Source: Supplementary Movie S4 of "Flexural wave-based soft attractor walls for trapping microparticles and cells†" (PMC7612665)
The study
The authors build a microfluidic device in which a piezoelectric transducer vibrates a 1 mm thick glass microscope slide carrying a channel moulded in soft silicone (PDMS). They test how the resulting low-frequency ultrasound (below 200 kHz) moves plastic microparticles and living, swimming cells.

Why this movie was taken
It compares two strengths of ultrasound on a motile cell, the unicellular green alga Chlamydomonas reinhardtii (wild-type strain CC-125), which swims at about 50–200 µm/s. After a title card, two panels are side by side: left, transducer driven at 40 Vpp (peak-to-peak volts); right, 64 Vpp. The drive frequency is 164 kHz. Images are greyscale, from an inverted microscope; no fluorescent marker is described. The channel is rectangular in cross-section, probably 200 µm wide and 100 µm high. Labelled real time; no clock is printed. Scale bar 100 µm. The text does not say whether the ultrasound is on from the first frame.

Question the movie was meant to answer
How do the position and movement of the swimming algae in the channel compare at the two driving voltages?

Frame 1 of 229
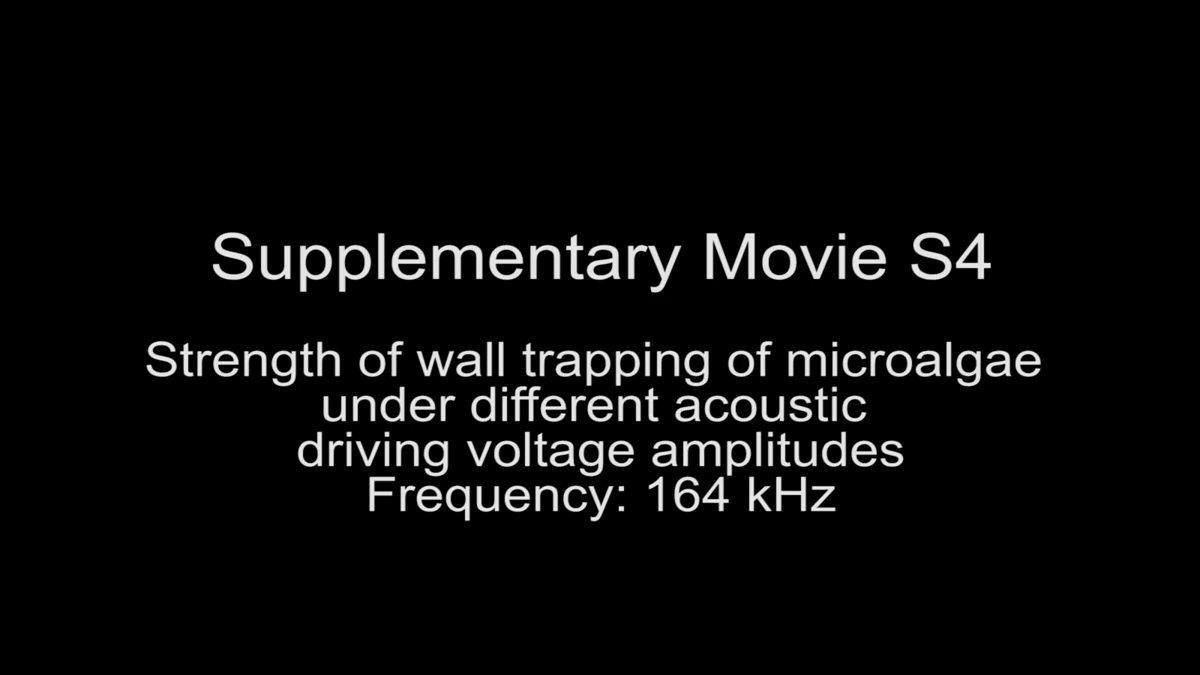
Each Chlamydomonas cell is a self-propelled swimmer, and this experiment sets its propulsion against an acoustic force. From other work, the cell body is about 10 µm across and pulls itself forward with two anterior flagella. Dynein motors in the flagella burn ATP to slide microtubules, producing a breaststroke at roughly 50 beats per second. The thrust is only tens of piconewtons, balanced by viscous drag, so the cell stops almost at once when beating stops. Slight asynchrony between the flagella turns the cell, so an undisturbed population should wander through the whole channel and scatter off its walls.

At 164 kHz the wavelength in water is about 9 mm, far wider than the channel, so a standing wave fitted across the fluid is unlikely. The force probably arises from the sound field set up by the vibrating glass and PDMS, perhaps with streaming. If it scales with voltage squared, 64 Vpp would push about 2.6 times harder than 40 Vpp. The test is whether cells can still swim away from the wall.

This frame is only a title card naming "wall trapping"; no cells are visible, so their positions, motility and response are still unknown.

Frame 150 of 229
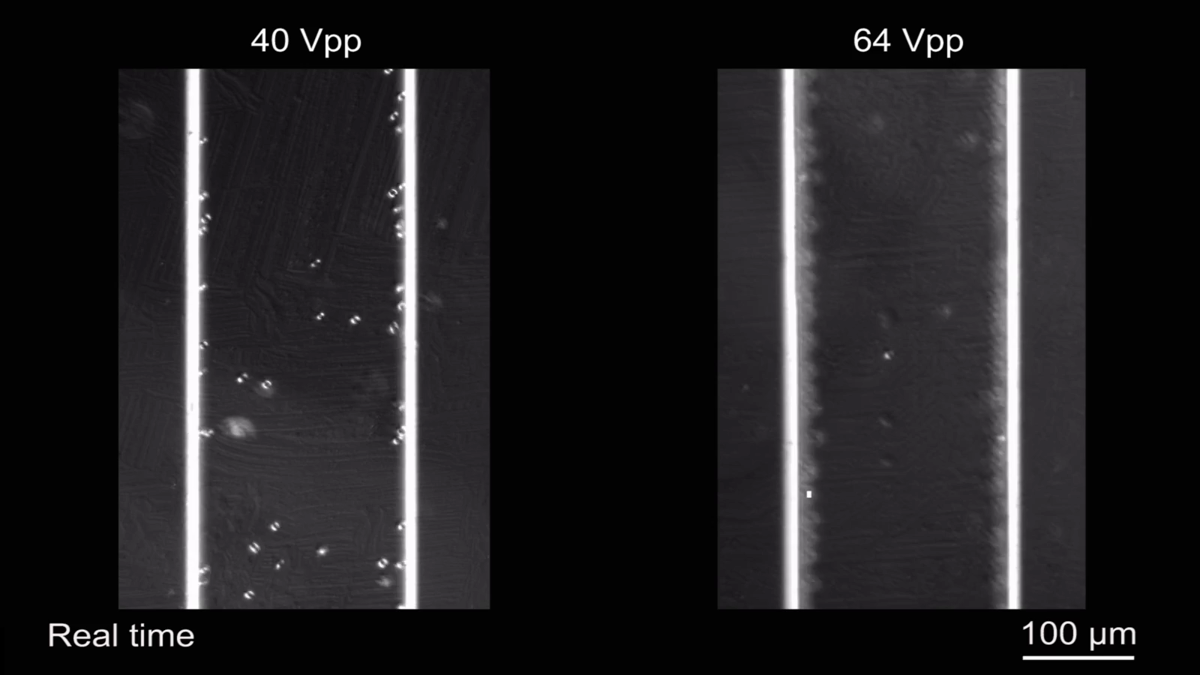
At 40 Vpp the algae seem only partly confined. Many sit singly or in small groups within a cell diameter or two of either sidewall, while about a dozen remain in the channel interior. Each pair of bright points is probably the two refracting edges of one cell body. At 64 Vpp cells apparently form a nearly continuous layer, roughly 20 µm deep, along both walls, leaving only a few in the middle; they look out of focus, so I cannot count them.

Accumulation on both sides suits an outward force directed to each wall. Probably the weaker field is close to flagellar thrust, so a fast or well-oriented cell can swim away, whereas the stronger field exceeds it for most cells. Being held need not mean the flagella have stopped.

This is a single view of each condition, so escape and motility are not yet shown. Denser loading, longer exposure or the swimmers' own tendency to linger at walls could also contribute.

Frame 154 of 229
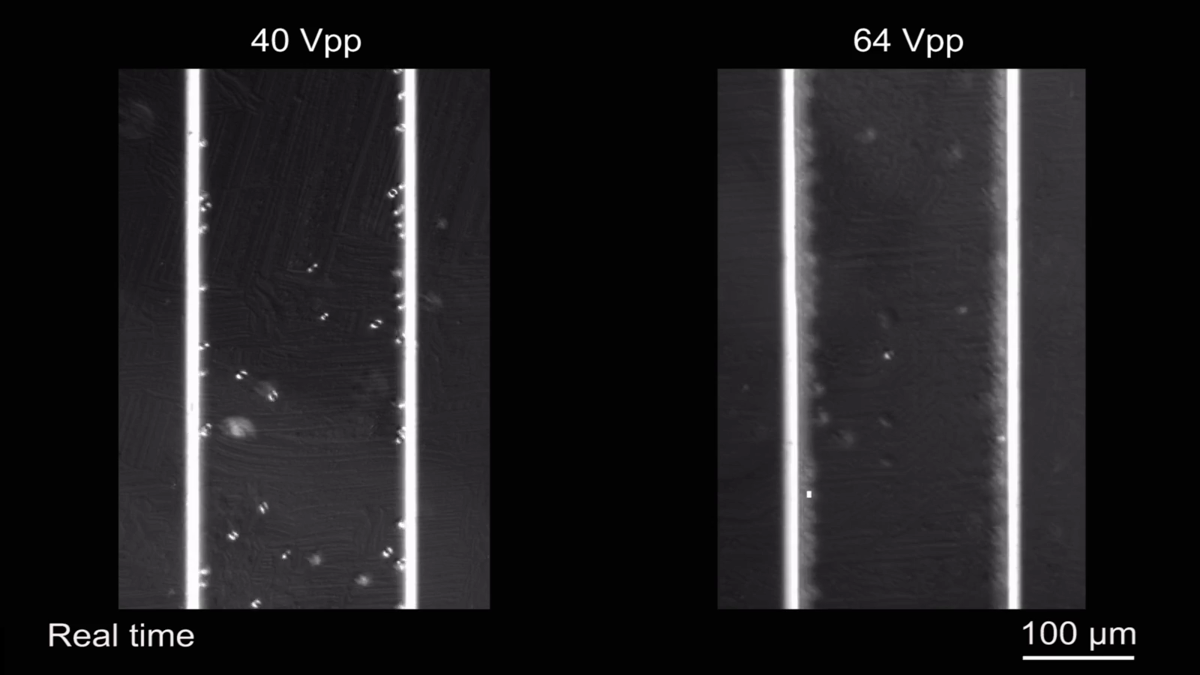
The algae are still swimming under both drives, so sound is biasing where they go rather than stopping their flagella. At 40 Vpp, interior cells travel about 10–20 µm in different directions: one heads for a sidewall, two near each other move obliquely toward the opposite wall, and a blurred cell moves inward from the wall region. A single streaming flow would hardly carry neighbours such different ways, so flagellar propulsion probably drives much of this. Most wall-side cells stay there, and a few just off the wall close the gap.

At 64 Vpp both wall layers persist, but one or two blurred cells emerge beside one layer, the farther reaching about 40 µm from the wall. They probably swam out, though arrival from another depth is possible. Another cell crosses toward the opposite wall. The stronger field therefore seems to make departure rare rather than impossible, softening my earlier picture. A few central objects never move and may be stuck cells or debris, so they should not be counted as resisting swimmers.

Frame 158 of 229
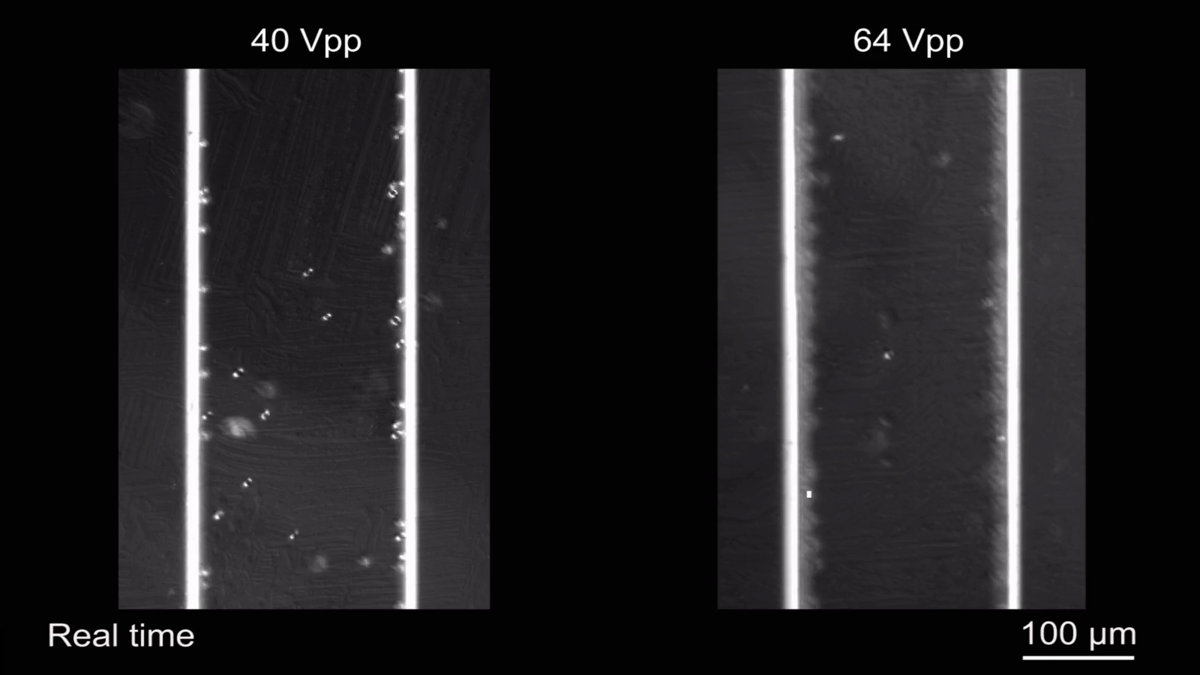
At 64 Vpp two algae are already being drawn to opposite walls at a rising pace. One goes from about 65 to 36 µm off its wall in steps of roughly 4, 5, 8 and 12 µm per frame; another goes from about 41 to 23 µm in steps of about 7 and 11 µm, then stops against its layer. Viscous drag makes speed follow force, so lengthening steps suggest a wallward pull that grows with proximity, added to flagellar thrust; both cells sharpen as they go, so turning into the imaging plane could contribute. Escape occurs too: one cell that emerged earlier keeps going, to about 75 µm from its wall, while its companion seems to fade back into the layer.

At 40 Vpp the exchange runs both ways without such acceleration. Two cells swim outward and join one sidewall, while another slips along that wall and peels about 10 µm off it, blurring as it goes. Two neighbouring cells move in parallel, some 25 µm obliquely toward the opposite wall, while a third nearby heads along the channel in the other direction. A few interior cells barely drift, which fits weak long-range pull unless they are stuck to a surface.

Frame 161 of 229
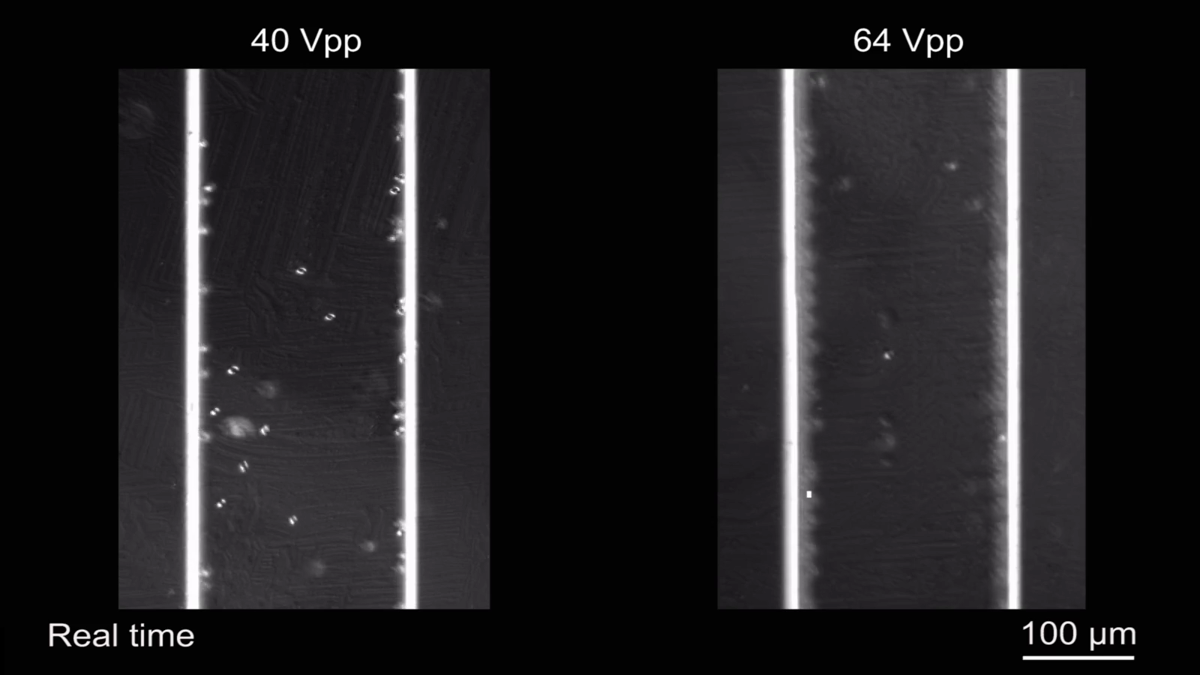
The alga accelerating toward one wall at 64 Vpp is captured: from about 36 µm out it covers roughly 20 µm in the next frame, then merges into the layer. This continues one track whose steps lengthened throughout, and free cells elsewhere move nearer 5 µm per frame, so a near-wall pull probably adds to its swimming; a merely fast swimmer would not keep speeding up. Another blurred cell moves 20 µm inward from the same layer, and two appear off the opposite layer, so departures continue.

At 40 Vpp cells that leave the wall can be recaptured within a short distance. The blurred cell beside one sidewall, probably the one that peeled off earlier, swims about 10 µm along it and rejoins the wall-side group; a neighbour closes its own gap. On the opposite side one cell edges about 7 µm inward.

Four interior cells at 40 Vpp shift 11–15 µm the same way along the channel, while one nearby goes the other way. Weak local streaming therefore remains possible alongside flagellar propulsion.

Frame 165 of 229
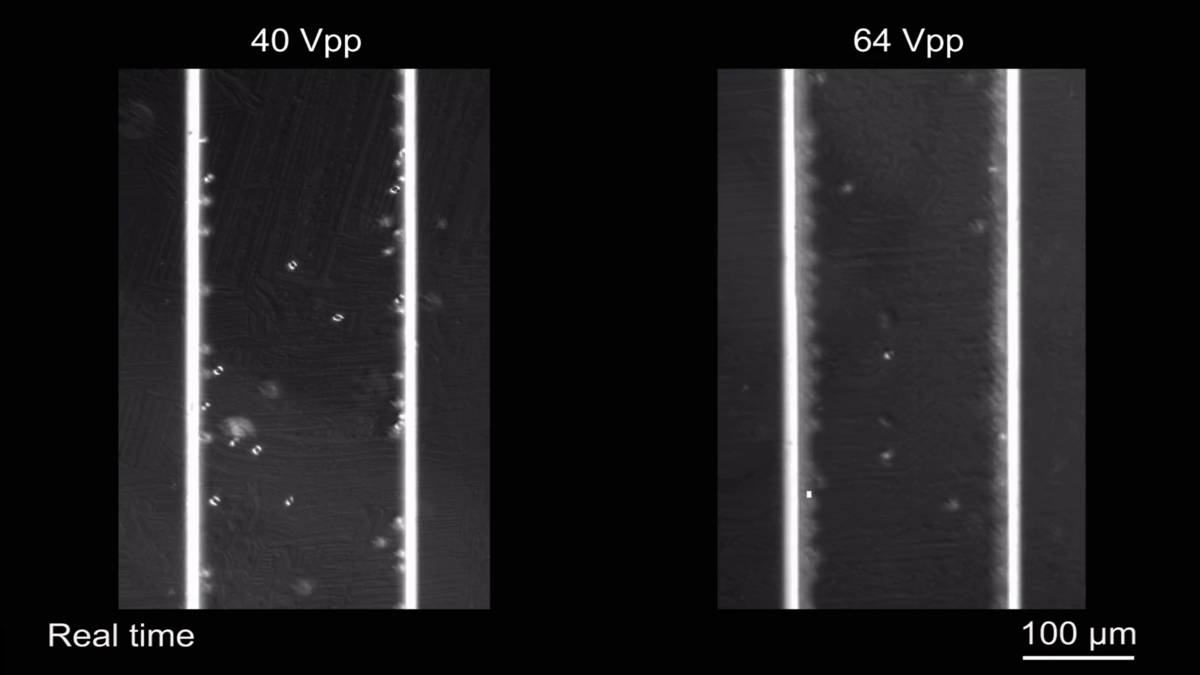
At 64 Vpp one alga now shows the pull steepening near the wall. It starts about 50 µm out and moves straight outward in lengthening steps of roughly 4, 6, 10 and 17 µm per frame, reaching the edge of the wall layer. Inertia is negligible for such a cell, so speed follows the momentary force. If its flagellar thrust stays constant, the added pull probably exceeds thrust in the last 20–30 µm, though the cell rotating into the imaging plane could contribute. This strengthens the earlier single-step hint of capture.

At 40 Vpp a cell closing from about 28 to 15 µm keeps a nearly even 3 µm step, as swimming alone could produce, while two cells edge about 10 µm off the opposite wall.

Two interior neighbours there travel about 20 µm in opposite directions along the channel, weakening my local-streaming suggestion. Trapping at 64 Vpp remains incomplete: a cell near one wall moves about 20 µm inward, slowing as it goes.

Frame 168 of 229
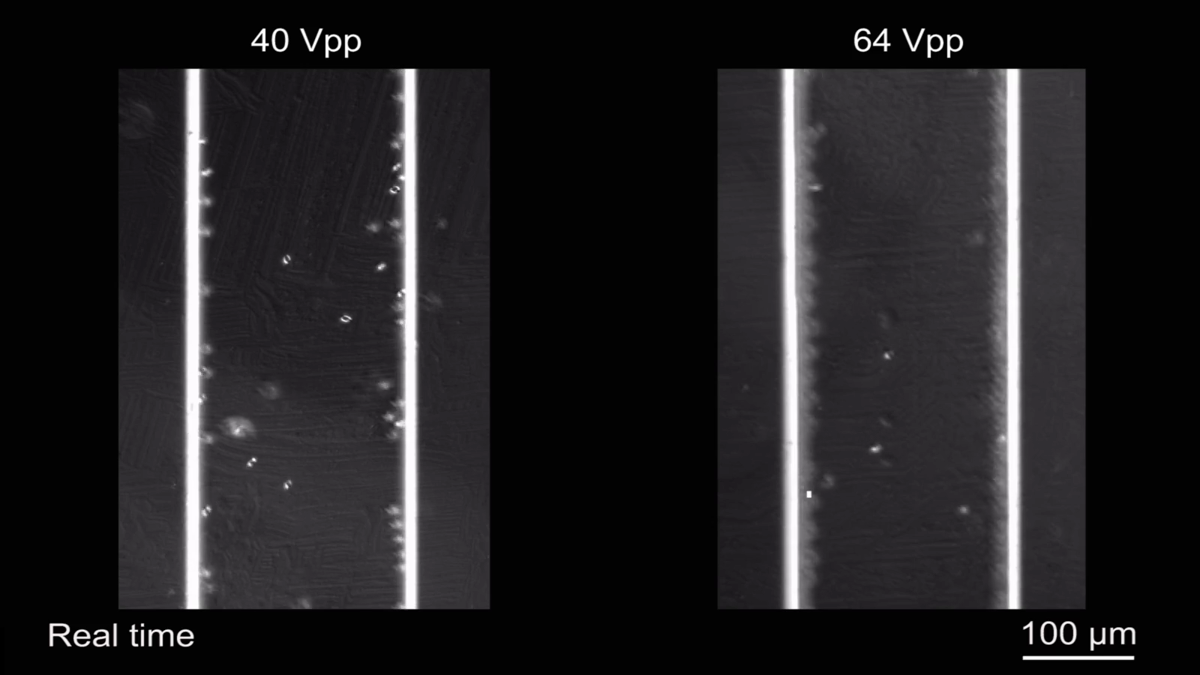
Capture at 64 Vpp repeats in a second alga, which makes a wall-directed pull that steepens with proximity more convincing. This cell, which had left the same layer blurred about ten frames before, swims straight back in steps of roughly 4, 8 and 16 µm per frame, from about 43 to 15 µm out, where it meets the layer. A cell nearing the opposite wall also speeds up, though over smaller distances. Since viscous drag makes speed track net force, acoustic pull is probably adding to flagellar thrust, but reorientation could contribute. Escape continues too: a blurred cell moves about 10 µm out of one layer.

At 40 Vpp two cells join one wall in short steps of at most about 6 µm, while on the other side one blurred cell returns, two move inward by 5–10 µm, and another appears about 20 µm out. Weaker pull apparently leaves near-wall swimming more reversible.

One bright central object at 64 Vpp moves about 11 µm and is not debris: it is the alga that swam farthest from its wall earlier. It had paused about 80 µm out, close to the fixed marks, sharpening in place, and now starts back.

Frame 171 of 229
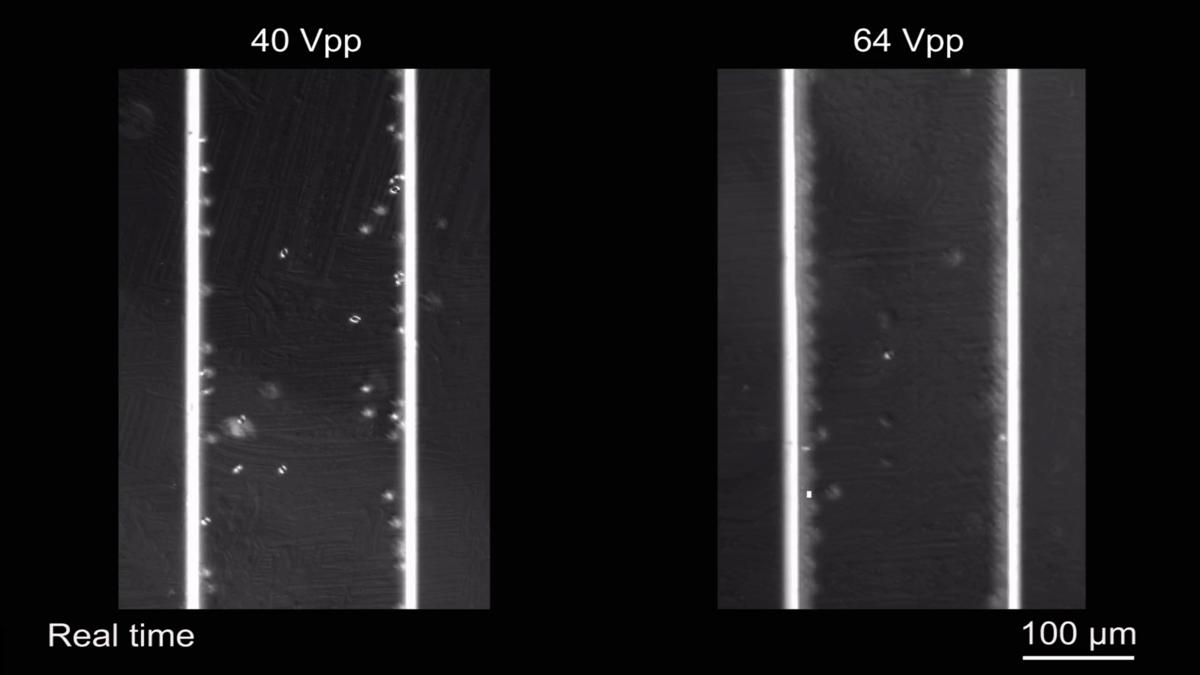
Acoustic pull at 64 Vpp now seems to reach deeper into the channel than I thought. The central alga that had just begun moving heads straight for one wall in steps of about 16, 20 and 25 µm per frame, from roughly 70 µm out into the wall layer. A second, starting about 45 µm from the opposite wall, takes steps of about 11 and 18 µm, then merges with that layer. These steps are several times those of most free cells, so flagellar thrust alone is an unlikely cause. My idea that trapping acts mostly in the last 20–30 µm was too narrow.

Each of these two cells is returning to the wall it left 11–19 frames earlier. Each went out blurred and comes back sharp, so it changed depth on the way, and the pull perhaps varies with depth. Another blurred cell meanwhile swims obliquely inward at a steady 8–9 µm per frame.

At 40 Vpp several cells leave one wall, two moving inward almost together by nearly 20 µm, while a neighbour joins that wall in steps of about 5–9 µm. Opposite traffic argues against a lapse in the field; weaker pull probably lets swimming direction decide.

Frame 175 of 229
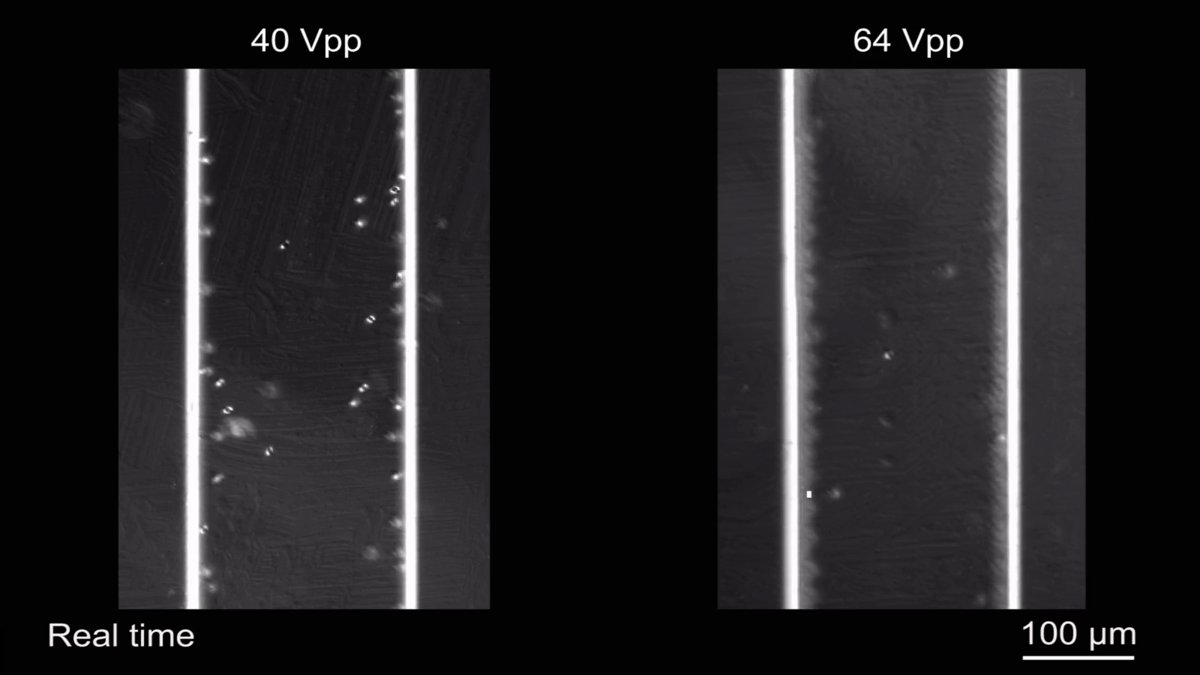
At 40 Vpp the algae still cross the channel largely on their own flagella. One swims straight toward a sidewall, from about 48 to 35 µm away, at an even 3–4 µm per frame, without the lengthening steps seen at similar distances at 64 Vpp. That fits a pull strongly dependent on voltage. Another joins the same wall, while on the opposite side two interior cells head outward as one leaves the wall by about 14 µm.

Of the two cells that left together earlier, the trailing one slows from about 7 to 1 µm per frame in its inward progress, turning along the channel. A pull fading with distance should let an escaper speed up, so steering or a change in depth probably explains this better than drag-back.

At 64 Vpp one cell appears to fade back into its layer, while a blurred interior cell drifts obliquely about 14 µm. Another hovers 35–40 µm from a wall: thrust might balance pull there, or it may be stuck.

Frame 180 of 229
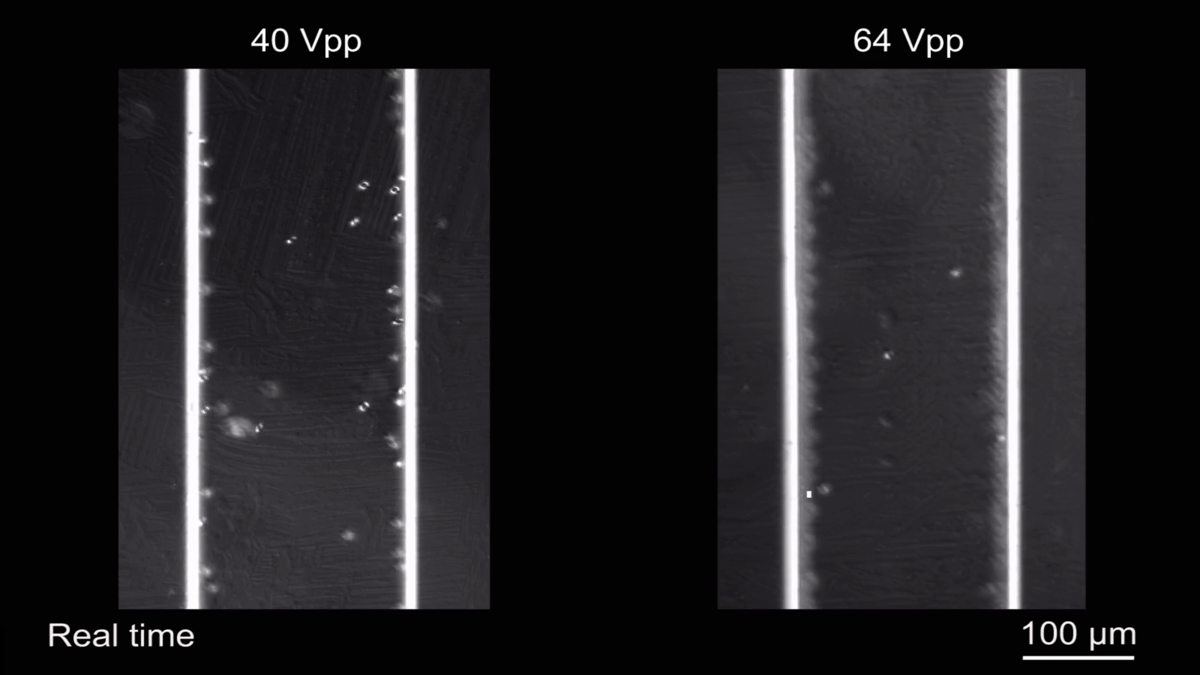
The weaker field also captures algae, but over a shorter reach and more gently. At 40 Vpp one cell swims straight to a sidewall from about 35 to 11 µm away, its steps lengthening from 3–4 to about 8 µm per frame. A neighbour's steps grow from about 6 to 10 µm before it joins that wall, and three more cells settle against the opposite one. This corrects my contrast with 64 Vpp: acoustic pull probably adds visibly to flagellar thrust at 40 Vpp too, mainly within the last 30 µm, though steering could contribute.

Escape remains possible. One cell peels about 20 µm off and is drawn back, while a blurred cell heads inward at a steady 4 µm per frame, again hinting that cells away from the focal depth feel less pull.

At 64 Vpp the cell that hovered creeps about 9 µm wallward, so it is not stuck. Another moves outward only as it sharpens, and a blurred cell emerges to about 30 µm from one wall.

